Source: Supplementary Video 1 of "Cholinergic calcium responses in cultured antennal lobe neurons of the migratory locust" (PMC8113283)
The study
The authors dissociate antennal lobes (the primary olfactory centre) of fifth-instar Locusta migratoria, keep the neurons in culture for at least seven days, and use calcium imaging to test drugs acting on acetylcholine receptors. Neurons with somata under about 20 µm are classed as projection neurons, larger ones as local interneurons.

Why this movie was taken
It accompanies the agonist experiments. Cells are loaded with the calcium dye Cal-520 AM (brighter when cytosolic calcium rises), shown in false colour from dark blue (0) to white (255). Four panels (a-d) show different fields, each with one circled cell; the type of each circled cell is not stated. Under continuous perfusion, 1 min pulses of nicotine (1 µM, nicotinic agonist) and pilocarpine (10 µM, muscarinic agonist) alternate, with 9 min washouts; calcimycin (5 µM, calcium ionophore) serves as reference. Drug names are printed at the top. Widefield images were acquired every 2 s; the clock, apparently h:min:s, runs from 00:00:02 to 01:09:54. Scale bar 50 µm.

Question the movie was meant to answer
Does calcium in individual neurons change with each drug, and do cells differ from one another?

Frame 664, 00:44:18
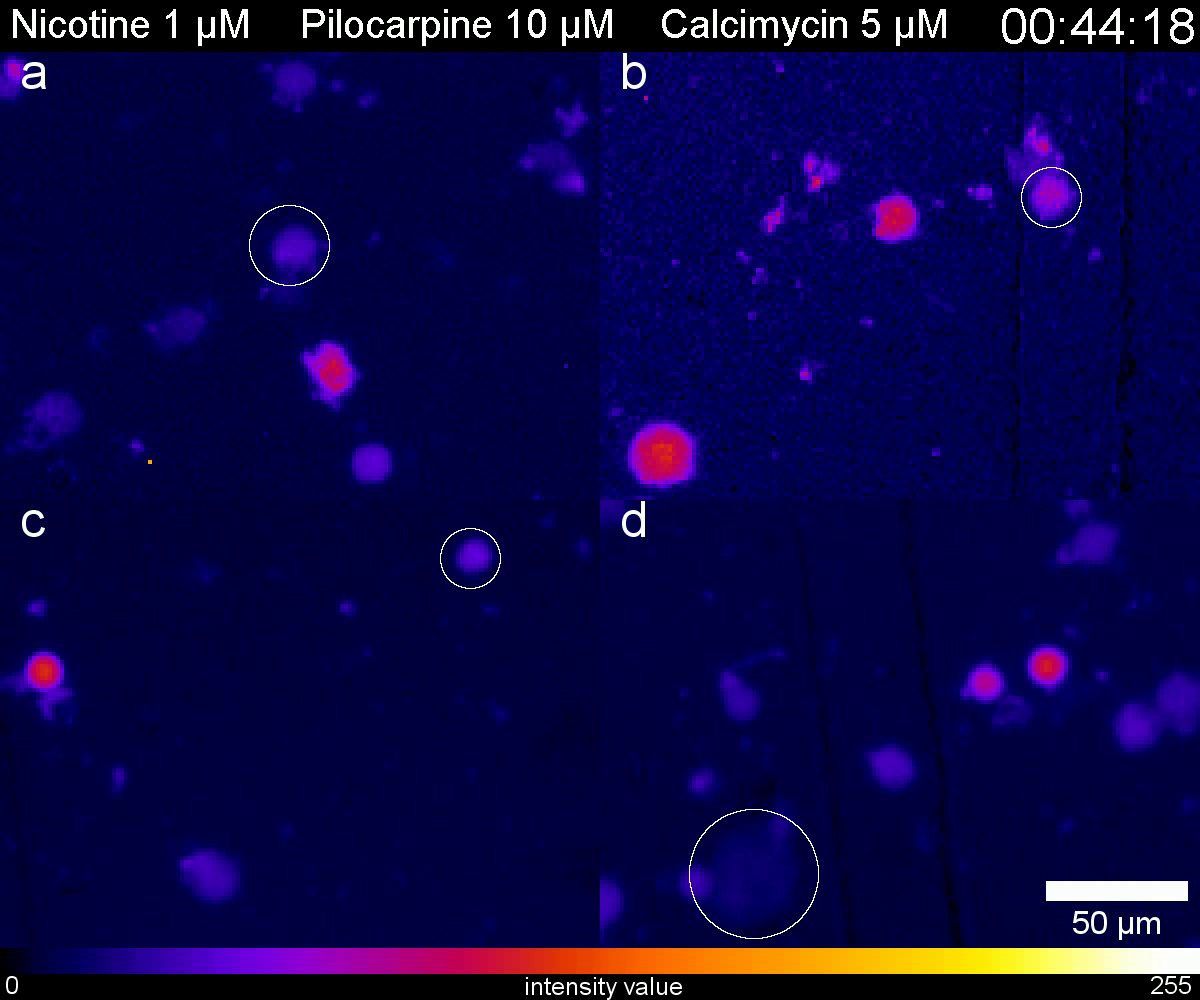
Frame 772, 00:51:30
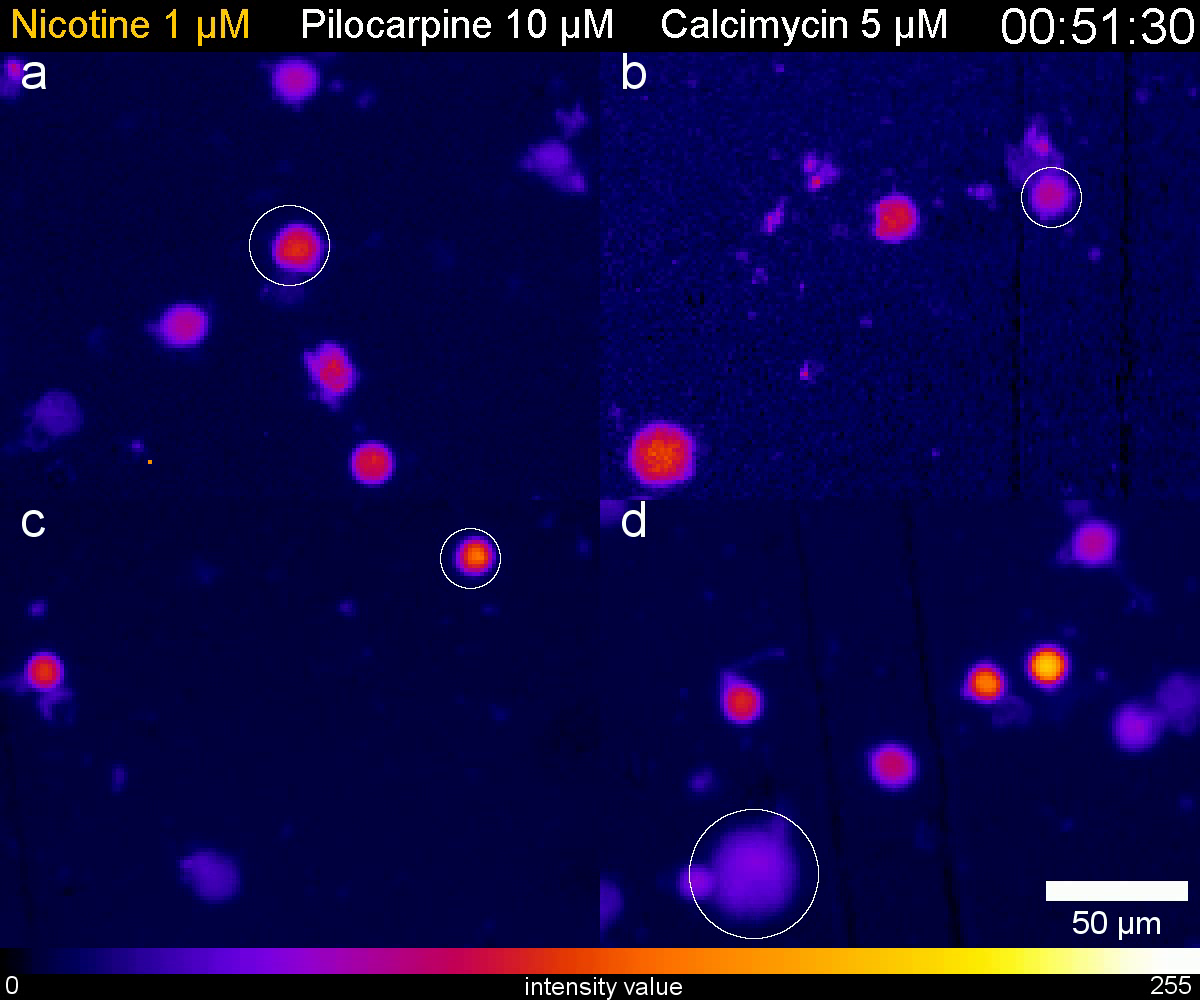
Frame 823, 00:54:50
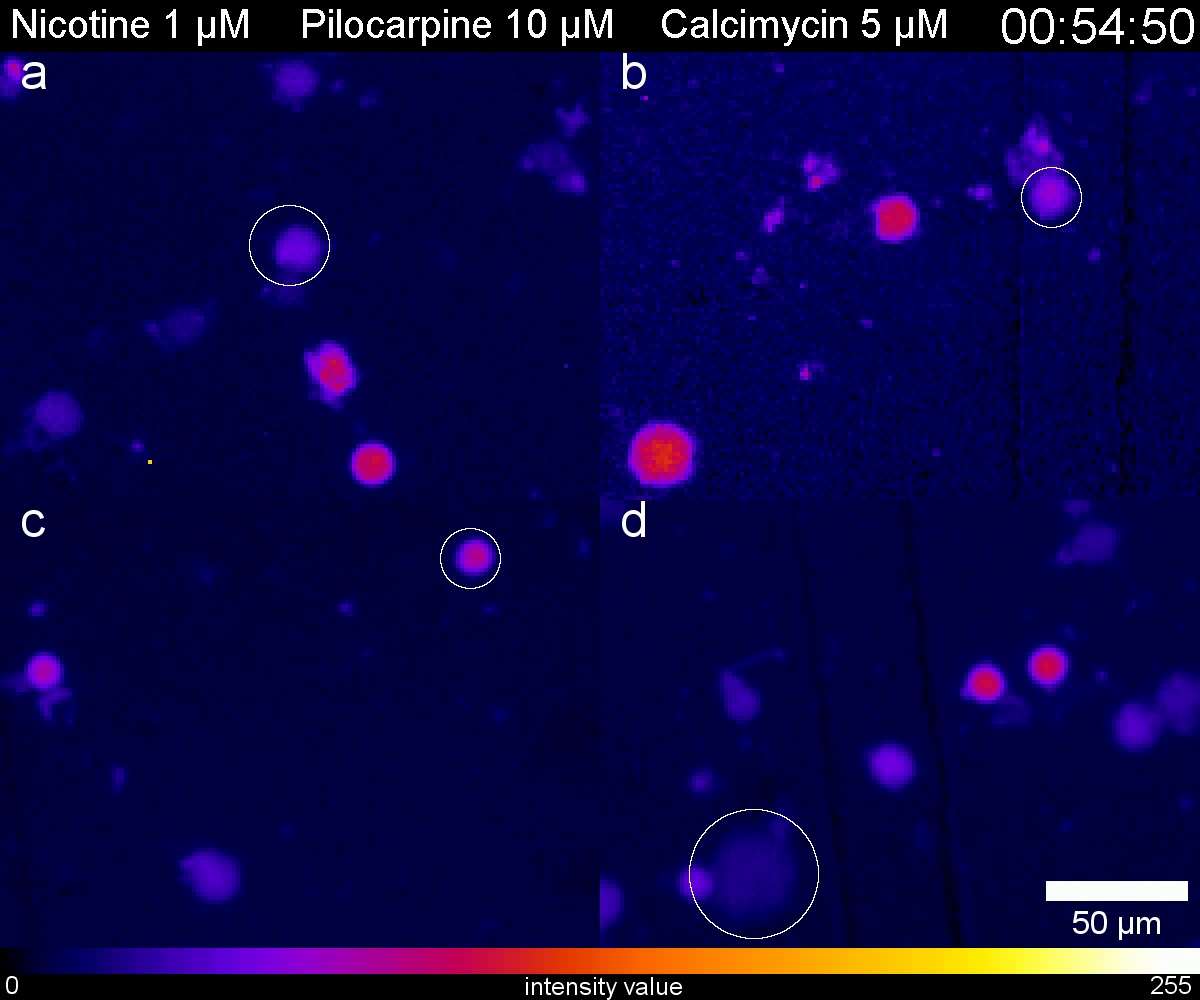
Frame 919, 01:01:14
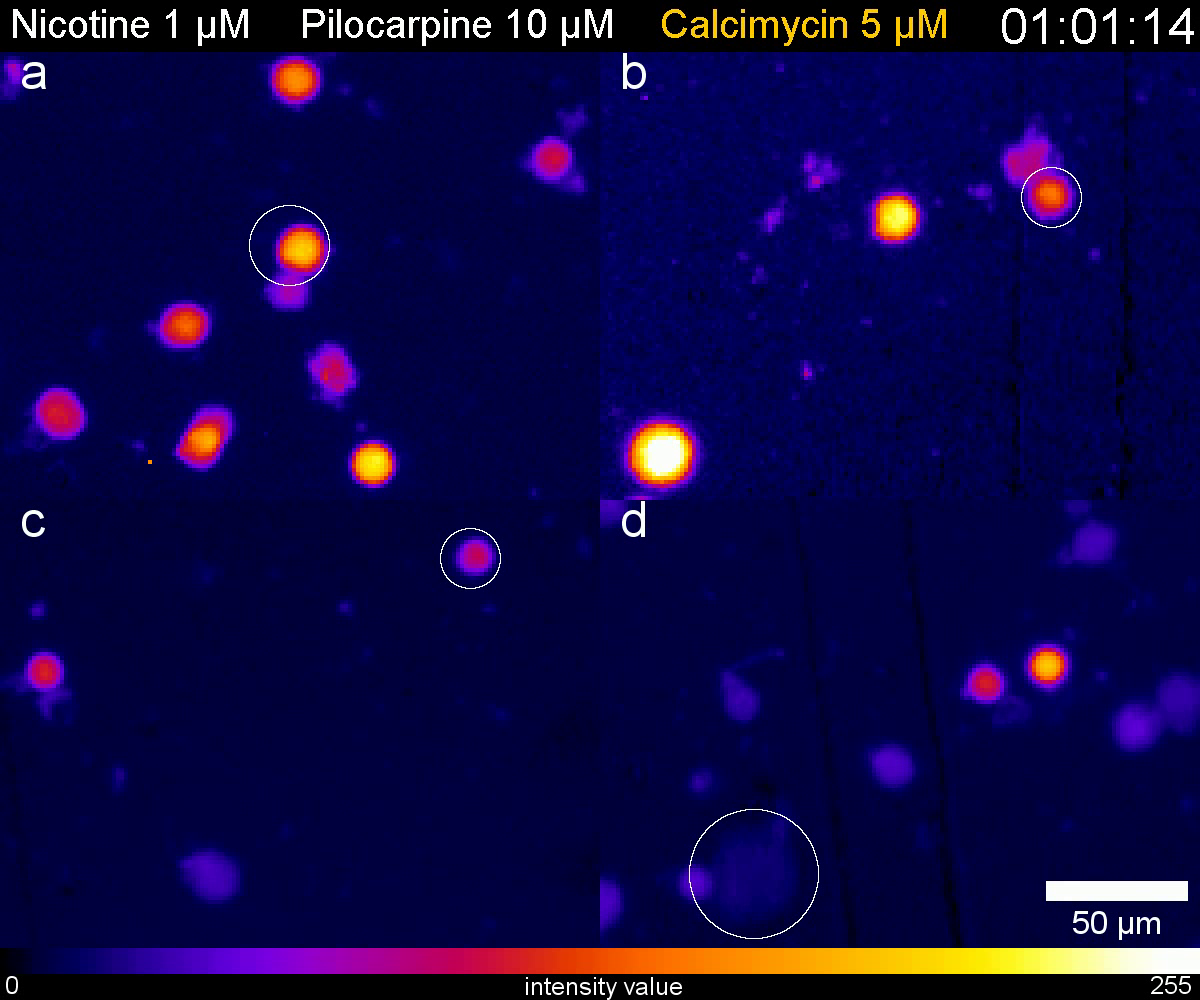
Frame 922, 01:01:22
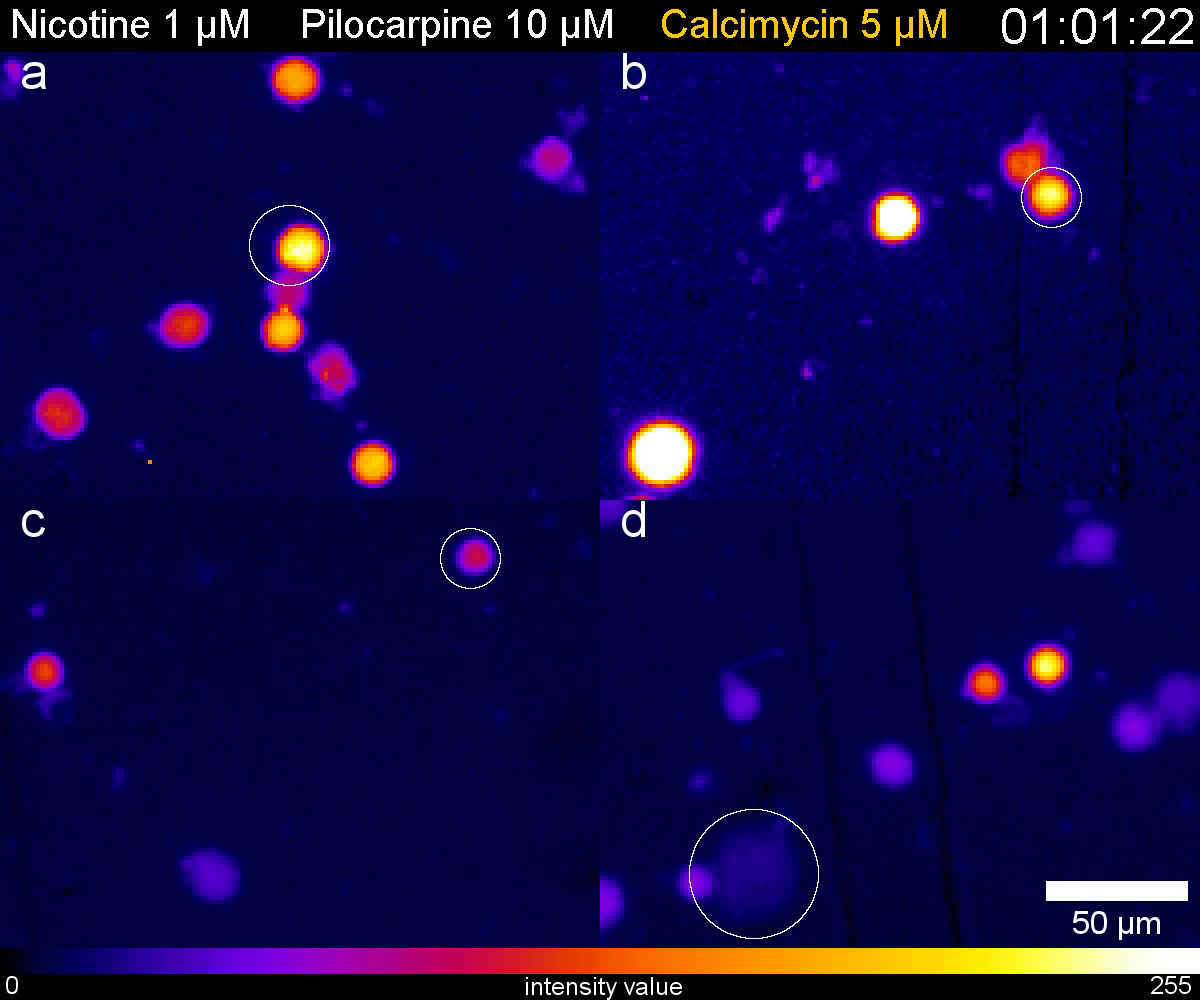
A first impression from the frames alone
A steady neuron switches into lasting calcium fluctuation after the third nicotine pulse. Seen: this soma is flat between pulses from frame 1 to 748, and after the first two nicotine pulses it is back near rest by frames 210 and 509. After the third pulse it stays raised at 808, is lower at 823, higher at 838, lower at 868, raised at 898 and low at 919, with no drug marked. Inference: the third pulse may have moved a quiet cell into an intrinsically active or store-oscillating state that outlasts the drug by about ten minutes. This differs from the pair, which fluctuated from the start. Cumulative light or calcium stress is an alternative.

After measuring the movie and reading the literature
One locust neuron flickers after third nicotine pulse
One of 18 cultured locust smell-centre neurons that responded to the third nicotine pulse went from faint to strong irregular calcium flickering that lasted through the washout, but it had begun to flicker faintly earlier, it fails the authors' own test for healthy cells, and no drug-free control exists.

No drug-free or equal-light control exists, and this cell fails the authors' own test for undamaged neurons. What follows is one event in one cell.

A projection-neuron-sized soma in panel d (about 13.5 µm) is nearly silent between pulses for 37 minutes, responding strongly to nicotine and weakly to pilocarpine. After the third nicotine pulse it returns to its earlier level at 54.7 min, then restarts and flickers irregularly until the ionophore arrives, and beyond. Detrended SD over the gaps is 0.4, 0.5, 1.4, 2.9, then 9.0. The signal is cellular: soma halves move together, surroundings are steady, the soma does not shift, and 18 non-responding ROIs in the panel stay quiet.

The first reader was wrong on two details. The cell was not flat to frame 748: small events recur from 37.5 min. Frame 919 already carries the calcimycin label.

Did nicotine switch it on? Noise is level just before the pulse (2.20, 2.32) and 14.05 after, which favours a contribution. The wider count does not. Of 18 cells responding to this pulse, one became over three times noisier and one over three times quieter; the median change in 34 ROIs is nil. The target's step is third of 306 transitions, and a larger one follows pilocarpine in another cell. Its nicotine response is 119-157% of its calcimycin response, above the 110% at which the authors exclude cells as damaged. Noise also rises across the hour in the population (p=0.004). I put a pulse-assisted rise in intrinsic activity at 45% and stress or declining health at 42%. Weak lagged correlations with three of eleven neighbours mean that network drive is unlikely but not excluded. Store release and membrane entry are untested.

The paper already describes intrinsic irregular transients, mentions spontaneous activity of surrounding cells in this video, and plots late bursts after carbachol in formerly quiet cells. It leaves agonist effects on spontaneous activity open. Its supplement matches panel d to Fig. 5a iv, but the circled trace looks like v, whose drug order agrees with the movie label.

Oscillation outlasting one minute of 1 µM nicotine is known in mouse hippocampal axons, and intrinsic transients in cultured fly antennal-lobe neurons. What remains new is the timing in one insect soma. Counting newly active cells among the authors' 253 projection neurons, excluding damaged ones, and a vehicle-only hour would decide it.

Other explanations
1. Declining health or cumulative light, dye, calcium or perfusion stress, with N3 coincidental or just the last load (about 42%). For: failed 110% rule; precursors from 37 min; median noise of 34 ROIs doubles from first to last gap (0.48 to 1.02, Wilcoxon p=0.004, ROIs not fully independent). Against: no ramp inside the gap just before N3; light was constant and low; only 2 of 21 ROIs quiet at first ever exceed noise 3 in a drug-free gap, so late noisiness is not inevitable.
2. Drive from neighbours (about 7%). Zero-lag |r| is 0.34 or less with 11 responders in panel d. Three of 11 reach nominal p<0.05 at lags of about 40-64 s (not corrected for multiple tests, short window; one is a panel-edge ROI). Weak, but network drive is not excluded at 8 s sampling.
3. Residual nicotine (about 5%). Against: return to about 39 before restarting; 4 ml/min flow; no comparable persistence after N1 or N2.
4. Motion, focus, saturation, display (1% or less): checks negative.
5. Wrong drug label for this panel: the supplement matches circled cells a-d to Fig 5a i-iv, where iv is P-N-P-N-P. By eye the circled panel-d trace fits v instead, N-P-N-P-N; so nicotine is probably right, though the authors' stated mapping says otherwise.

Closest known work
Nearest for the cells: PMC8113283, the source (opened): irregular spontaneous transients and late bursts after carbachol plotted in the same preparation; no claim that nicotine starts them.
Nearest for the effect: PMC3857818 (opened): 1 uM nicotine for 1 min causes calcium oscillations lasting 10-30 min after washout along mouse ventral hippocampal axons, alpha7-dependent, in about 80% of axons. Same dose and duration; differs in species, compartment, and in following a first exposure.
PMC12062127 (opened): cultured Drosophila antennal-lobe projection neurons have spontaneous transients insensitive to TTX, curare and picrotoxin but blocked by cobalt or PLTX-II; no nicotine-triggered onset.
PMC4849185 (passages): bumblebee Kenyon cells; neonicotinoid calcium responses return to baseline.
PMC3928307 and PMC6927941: abstracts only; background.
Left as new: the timing in one insect soma, after a third exposure. Ten searches found no insect report, which is weak evidence of absence.

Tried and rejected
Motion, focus, saturation, repeated frames and background flicker: rejected. A regular period: none clear at 8 s sampling. A population-wide N3 effect: not found. Target as the largest step of all: rejected, it is third of 306; it is largest only for whole-gap noise before versus after N3 (5.3x, next 2.4x). Nicotine-specific stepping: rejected by similar steps at pilocarpine. Independence from all neighbours: not established.

